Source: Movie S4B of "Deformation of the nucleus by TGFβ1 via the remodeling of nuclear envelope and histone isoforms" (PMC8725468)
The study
The authors treat cultured human Huh7 hepatocellular carcinoma cells with the cytokine TGFβ1 and examine the nucleus, using live confocal imaging, staining and depletion of individual proteins to ask how nuclear envelope proteins and histones are involved in any response.

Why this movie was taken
It follows the two types of nuclear lamin together with the chromatin in the same living cells. Cells express YFP-lamin B1 (green, B-type lamin), mCherry-lamin A (red, A-type lamin) and CFP-histone H2B (cyan, chromatin). All cells shown are TGFβ1-treated; there is no untreated control in this movie. Recording started after 24 h of TGFβ1 treatment, and the printed clock counts from the first image, not from TGFβ1 addition. Single merged panel; the images in the matching figure are sums of z-stacks. 46 frames, about 10 min apart judging from the clock, covering 7.5 h. Scale bar 15 µm.

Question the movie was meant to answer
Where are lamin A and lamin B1 relative to the chromatin in TGFβ1-treated cells, and how do the lamins and the chromatin behave over time?

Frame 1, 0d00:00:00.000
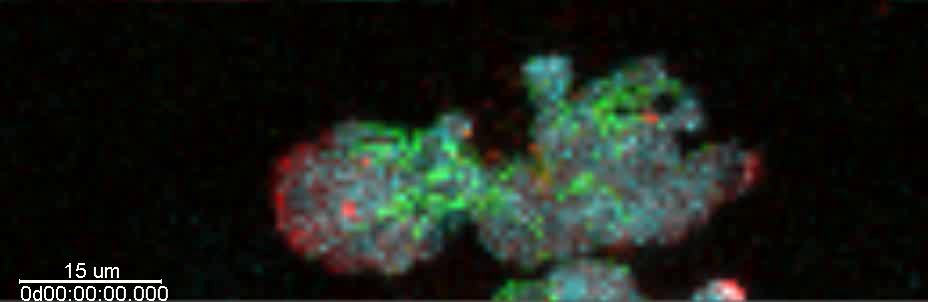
The nuclear lamina is a meshwork of A-type and B-type lamins lining the inner nuclear membrane, where it sets nuclear shape and stiffness and tethers peripheral chromatin. Lamin B1 stays membrane-bound through its farnesyl group, whereas mature lamin A loses that anchor and also has a nucleoplasmic pool. In most interphase nuclei both form separate but interwoven networks around the whole rim. TGFβ1 is known to drive epithelial-mesenchymal change and cytoskeletal remodelling, so this movie asks whether lamins and chromatin stay together in nuclei after a day of exposure.

The chromatin here is far from a smooth oval. H2B fills a rounded lobe joined by a narrower neck to a larger mass with several buds and a small chromatin-poor hole. The lamins are unevenly shared: lamin A is enriched on the round lobe's outer face and at the opposite far tip, with a few foci within the lobe. Lamin B1 is strong at the neck and across the inner part of the larger mass, including around the hole, but almost absent from the round lobe's outer face and the far tip. Those two ends therefore have lamin A and little lamin B1, so the lamina is probably weak there; the buds on the mass's upper side do carry lamin B1. Whether this is one lobulated nucleus or two touching ones is unclear, and without an untreated control the shape cannot yet be credited to TGFβ1.

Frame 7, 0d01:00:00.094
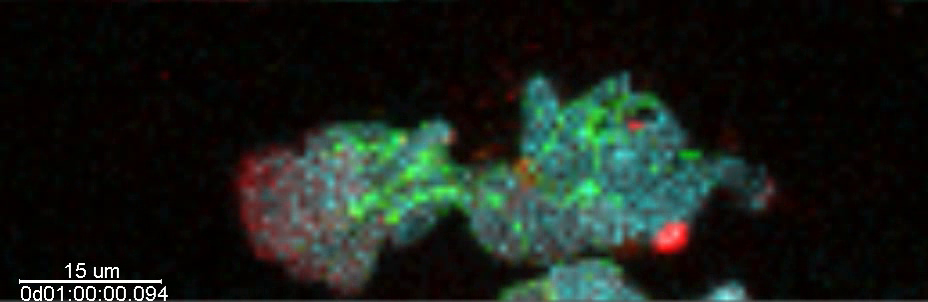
The larger chromatin mass abruptly loses about a third of its lamin A signal between 40 and 50 min, mostly from the side away from the neck and from the far bud, while H2B and lamin B1 stay behind. In that same 10 min step an intense, compact lamin A deposit with little H2B appears at the mass's lower margin, and it persists at 1 h. The likeliest reading is local nuclear envelope rupture: in other cells, nucleoplasmic lamins leak out and A-type lamins gather at the break, while DNA-bound histones are retained. Without a nuclear-import reporter this remains inferred; an extruded lamin A-rich bleb is an alternative.

The round lobe and the region beside the neck keep their mixed lamin A and H2B signal, so the lamin pools probably do not exchange freely, though one lobulated nucleus or two remains unresolved.

Meanwhile the round lobe pushes outward, lamin A-rich face leading, and sends down a second lobe. Lamin B1 stays at the neck, drawn into streaks along it, suggesting folding or tension. The far bud narrows to a stalk.

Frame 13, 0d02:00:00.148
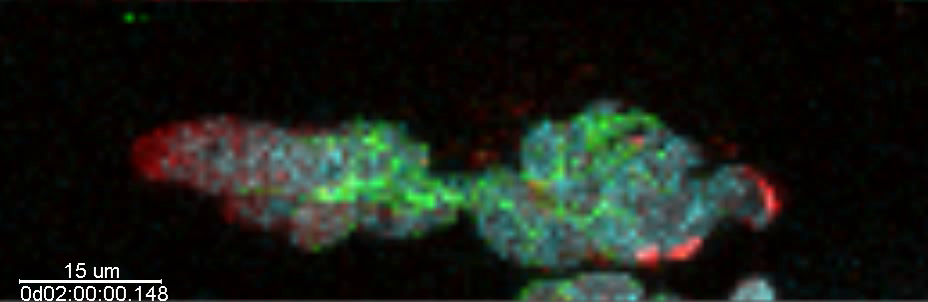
The round lobe behaves like a soft, deformable compartment. A lamin A-rich tip pushes out by 1 h 10 min, is drawn back by 1 h 30 min, then extends roughly 14 µm over the next 20 min. H2B is sparse at the leading tip, and by 2 h a broader, chromatin-filled lobe lies behind it, so lamin A leads and chromatin follows. Lamin B1 remains near the neck, in streaks along the lobe's axis. Cytoskeletal pulling or pressure-driven flow through a lamin B1-poor, compliant envelope could do this; neither is labelled.

In the larger mass, diffuse lamin A signal partly returns over the hour, favouring the rupture reading, with resealing and re-import. The lower lamin A deposit divides by 1 h 40 min and flattens along the chromatin edge by 2 h, more like a patch on the envelope than a shed fragment. The far bud also builds a bright lamin A cap from 1 h 10 min, possibly a second damage or repair site.

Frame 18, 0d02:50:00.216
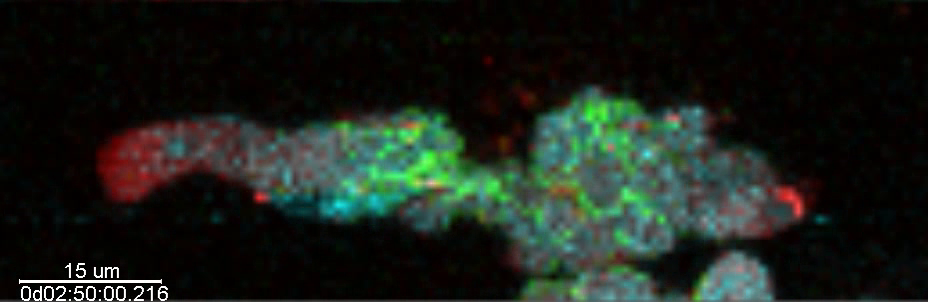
The lower lobe beside the round one probably ruptures between 2 h 10 and 2 h 20 min. It abruptly loses diffuse lamin A but keeps H2B, and a compact lamin A focus appears at its tip, repeating the earlier sequence in the larger mass. The adjoining round lobe keeps its lamin A, so the lower lobe is probably a separate or tightly constricted compartment. It remains lamin A-poor at 2 h 50 min and looks thinner, perhaps collapsed, with no sign of recovery yet.

The larger mass recovers further: its lower lamin A patch fades as diffuse lamin A spreads, consistent with completed repair. Its far bud broadens and regains lamin A, while the terminal cap persists with faint lamin A beyond it, possibly a small herniation.

The round lobe draws back, then from 2 h 30 min extends about 10 µm, forming a lamin A-rich, H2B-poor bleb. Lamin B1 stays behind near the neck, so the advancing envelope is probably lamin B1-poor and deformable.

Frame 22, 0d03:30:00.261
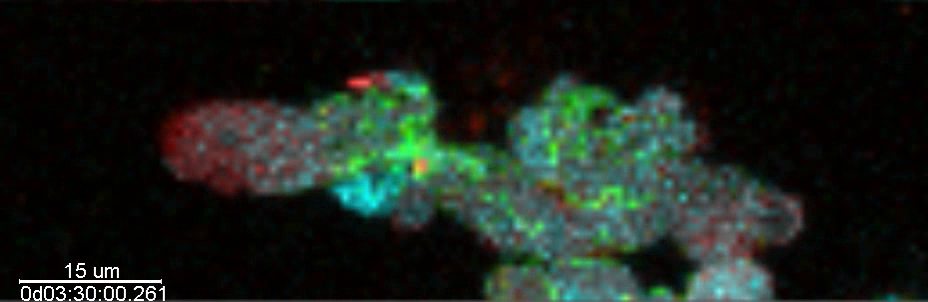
The ruptured lower lobe is failing to recover, unlike the larger mass, which had regained nearly all its lost lamin A within about an hour and 40 minutes. The lower lobe draws in from a long strip to a compact knob, its H2B signal intensifies and diffuse lamin A stays low, while its tip focus disappears by 3 h 20 min. Chromatin is probably compacting in a compartment that cannot re-import lamin A; ruptured micronuclei in other cells often behave this way.

A third site may be breaking on the opposite side of the neck: lamin A collects there from 3 h 10 min, beside a small H2B-rich, lamin A-poor patch. In the far bud, the lamin A cap fades by 3 h 20 min, leaving a thin lamin A rim around a chromatin-poor tip, consistent with repair of a herniation.

The round lobe retracts, fastest in the first 10 min, then loses its constriction and rounds up as H2B fills the bleb. This suggests elastic recoil or released force. Lamin B1 remains gathered in the neck.

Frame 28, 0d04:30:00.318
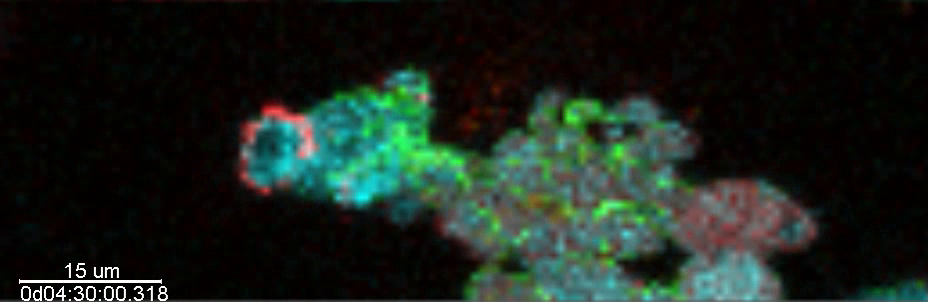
The round lobe most likely suffers the movie's clearest nuclear envelope rupture, between 3 h 40 and 3 h 50 min. Lamin A-rich, H2B-poor blebs bulge from its outer end first. Ten minutes later diffuse lamin A has dropped sharply back toward the neck, a faint lamin A haze lies outside, and H2B remains. Lamin A now forms an arc within the lobe, open outward, with dim chromatin beyond it; by 4 h it also lines the outer edge. In other cells, BAF recruits nucleoplasmic A-type lamins, but not farnesylated lamin B1, to ruptures (PMC8909658), so this is probably a repair scaffold. Lamin B1 is indeed scarce there and stays toward the neck.

The lobe shortens by roughly 7 µm and its projected area falls by about a third, while H2B and lamin B1 brighten as they pack together, consistent with lost pressure. The lamin A ring tightens around a chromatin-poor centre. Diffuse lamin A has not recovered by 4 h 30 min: the outer part has lost about three quarters of it. The larger mass keeps its lamin A, strengthening the case for two nuclei or a tightly sealed neck.

The patch opposite the neck fades after 4 h. The far bud swells and becomes lamin A-rich, resembling the round lobe before rupture.

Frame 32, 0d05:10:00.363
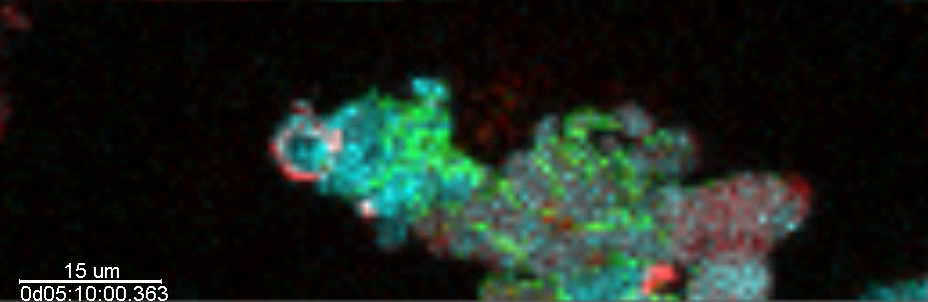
The round lobe is still unrepaired more than an hour after its probable rupture: H2B stays bright but diffuse lamin A stays flat at its low level. At its outer end, lamin A tightens from a patchy arc into a more continuous ring, shrinking from about 9 to 7 µm top to bottom as the lobe draws toward the neck. H2B increasingly overlaps the ring, and by 5 h 10 min fills a small bud that had been mostly lamin A. Lamin A is probably coating chromatin around a contracting herniation, with little lamin B1; coverage has evidently not restored import. A separate lamin A focus grows at the lobe's lower margin, beside a faint H2B bud, perhaps another weak site.

Between 5 h and 5 h 10 min, a lobe lying below the larger mass probably ruptures: it turns lamin A-poor, and an intense lamin A deposit appears beside it. This lobe lay across a dark gap from the mass early on and has since been pressed against it, so it probably belongs to a neighbouring nucleus, and the mass itself keeps its lamin A. The far bud also remains filled but gains a lamin A-rich, H2B-poor tip, resembling the round lobe's pre-rupture bleb.

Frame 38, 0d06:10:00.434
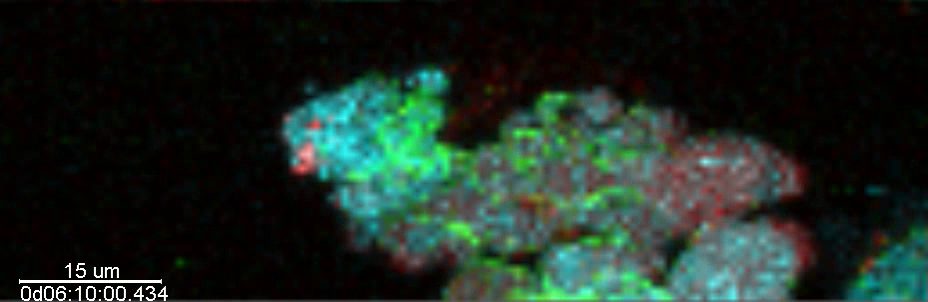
The round lobe's diffuse lamin A begins to return as its repair scaffold collapses. That pool stays flat until about 5 h 20 min and then climbs; by 6 h 10 min the lobe has regained roughly a third of what it lost, still faint against its dense H2B. Over the same period the lamin A ring tightens and loses its open centre by about 5 h 50 min, leaving two compact foci at the outer end by 6 h 10 min, while H2B fills the former hole. The herniation has probably been drawn in or closed, so nuclear import of lamin A has probably restarted nearly two hours after the rupture. The small lower focus also fades.

The lower lobes recover faster. Their intense deposit stays until 5 h 30 min, shrinks sharply over the next 20 min and is gone by 6 h, as diffuse lamin A returns to about its earlier level, consistent with repair. Dark gaps again separate them from the mass above.

The far bud's lamin A-rich tip shrinks, then re-forms by 6 h without diffuse loss, so such a bleb need not lead promptly to rupture. The adjacent lower lobe gains a similar cap. Lamin B1 stays at the neck and along folds.

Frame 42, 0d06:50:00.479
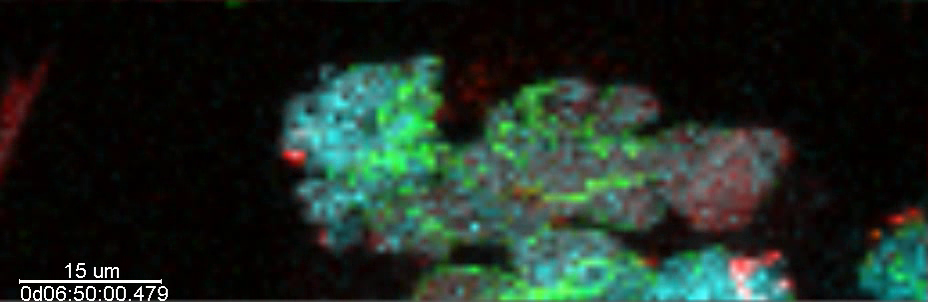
The lower lobe beneath the far bud probably ruptures between 6 h 30 and 6 h 40 min. It had a lamin A-rich cap at 6 h 10 min and swells against the far bud. It then becomes H2B-rich and lamin A-poor as intense lamin A deposits appear on its upper side, persisting at 6 h 50 min. A faint lamin A haze spreads outside the nucleus beside it, and the adjoining part of the next lower lobe dims as well, so lamin A is probably escaping into the cytoplasm from a shared pool. A gap opens as the lobe draws down, consistent with lost pressure. The far bud keeps its diffuse lamin A, so the two are separate compartments despite touching.

The far bud remodels without emptying: H2B-poor, lamin A-rich bulges form at its tip and toward the lower lobe by 6 h 20 min, then chromatin fills in as it rounds up. A small lamin A-poor patch under the tip cap at 6 h 20–6 h 30 min could be a brief local leak, but it fades.

In the round lobe, diffuse lamin A keeps rising, to about three quarters of the level in the larger mass, while the scaffold shrinks to one focus. The lobe also broadens as its H2B thins, consistent with a resealed nucleus importing protein and re-expanding. Lamin B1 forms a straighter, roughly 12 µm streak in the larger mass, probably an envelope fold.

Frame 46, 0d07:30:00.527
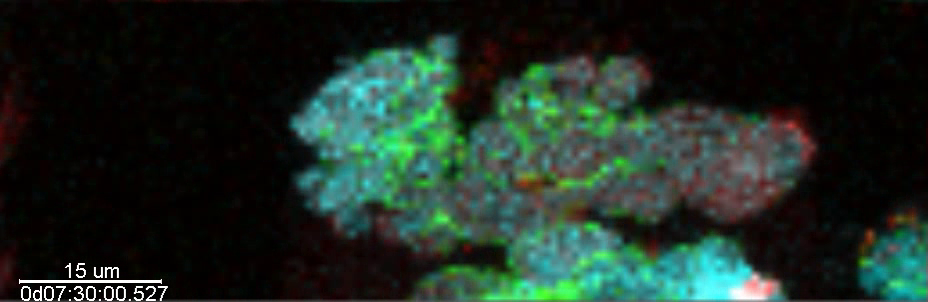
The round lobe completes its recovery as it clears the last of its lamin A repair scaffold. The remaining focus dims from 7 h 10 min and is gone by 7 h 30 min, while H2B fills a now smoother, tapered outer end. Diffuse lamin A is spread evenly through the lobe, at nearly nine tenths of the level in the larger mass. The break is therefore probably closed and import restored, more than 3.5 h after the probable rupture, although the chromatin stays denser than before it.

The lower lobe beneath the far bud stays lamin A-poor and H2B-rich. Its scattered deposits gather at the tip by 7 h and then overlap H2B, consistent with lamin A coating exposed chromatin. A faint lamin A haze now lies on both sides of the lower lobes, probably leaked lamin A filling that cell's cytoplasm.

The far bud extends a few micrometres and gains a lamin A cap by 7 h 10 min. An H2B-rich, lamin A-poor patch lies beneath it, perhaps another local leak, while the rest of the bud keeps most of its lamin A.

Lamin B1 stays near the neck, and its streak shortens and curves, suggesting a relaxing fold. Over the movie, H2B stayed with the chromatin while lamin A repeatedly leaked, gathered and returned, but TGFβ1's contribution cannot be judged without a control.

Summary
The lamina normally encloses chromatin and helps set nuclear shape, but in these TGFβ1-treated cells it is unevenly built. Lamin B1 concentrates at the neck, across the inner part of the larger mass and along folds, while lamin A dominates the lobe fronts. These fronts bulge, draw back and probably rupture, losing diffuse lamin A while DNA-bound H2B stays.

The larger mass probably ruptures at 40–50 min, loses about a third of its lamin A and regains nearly all of it by about 2 h 30 min. The round lobe extends roughly 14 µm by 2 h, with lamin A ahead of chromatin. The small lobe beside it probably ruptures at 2 h 10–2 h 20 min and is still lamin A-poor at 3 h 30 min. The round lobe follows at 3 h 40–3 h 50 min. Its lamin A forms an arc, then a ring (4 h 30 min), then foci (6 h 10 min) that are gone by 7 h 30 min. Its diffuse pool stays low until about 5 h 20 min, then climbs to nearly nine tenths of the larger mass's level by the end. Lower lobes, probably of a neighbouring nucleus, rupture at about 5 h 10 min and 6 h 40 min; the second leaves a lamin A haze in the cytoplasm. This movie has no nuclear-import reporter, so each rupture is inferred. In a companion movie from the same study, GFP-NLS left a treated nucleus in the same 10 min step as a lamin A deposit formed, which supports the reading.

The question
The movie answers this largely by description. Lamin A and lamin B1 do not line the chromatin evenly. Lamin A lies at or beyond the chromatin edge at lobe tips (0 h, 2 h) and around a chromatin-poor centre (4 h 30 min). Lamin B1 overlies chromatin near the neck, in the larger mass and in streaks (2 h, 6 h 10 min), leaving the round lobe's outer end and the far bud poorly covered. Over time, chromatin follows or fills lamin A-led bulges, H2B persists where diffuse lamin A disappears (4 h 30 min), and lamin A can later return (7 h 30 min).

Few nuclei are shown, all treated and probably z-projected, so rim and interior signal cannot be cleanly separated. In the study's untreated H2B movie the nuclei stay smooth and mostly oval, and in its treated one many are lobed. That favours a TGFβ1 effect on shape, but one untreated field without lamin markers cannot show that TGFβ1 causes the ruptures.

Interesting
1. Lamin B1-poor fronts bulge, and the round lobe's bulge preceded its probable rupture, so lamin B1 loss may create weak sites. The reverse is possible too: in other cells, lamin B1 loss from a bleb marks a past rupture (PMC12669966), and ruptures before the recording cannot be excluded. The far bud kept most of its lamin A despite similar blebs, so weakness alone may not suffice. Confidence is moderate. Restoring or depleting lamin B1 while imaging an NLS reporter, with and without TGFβ1, would test this.

2. Recovery has different delays: it begins soon after rupture in the larger mass, but in the round lobe only after about an hour and a half, when the lamin A ring is losing its open centre. The scaffold may cover the hole well before the membrane seals and import resumes. I am confident of the difference but not the cause. An NLS reporter with labelled BAF, CHMP4B and nuclear pores would separate late sealing from late import.

3. Lamin A loss stops near the neck, while the mass beyond keeps its pool (4 h 30 min). This could mean two touching nuclei or a constriction that blocks exchange; I cannot tell which. Photobleaching a nucleoplasmic protein on one side, plus three-dimensional membrane imaging, would decide.

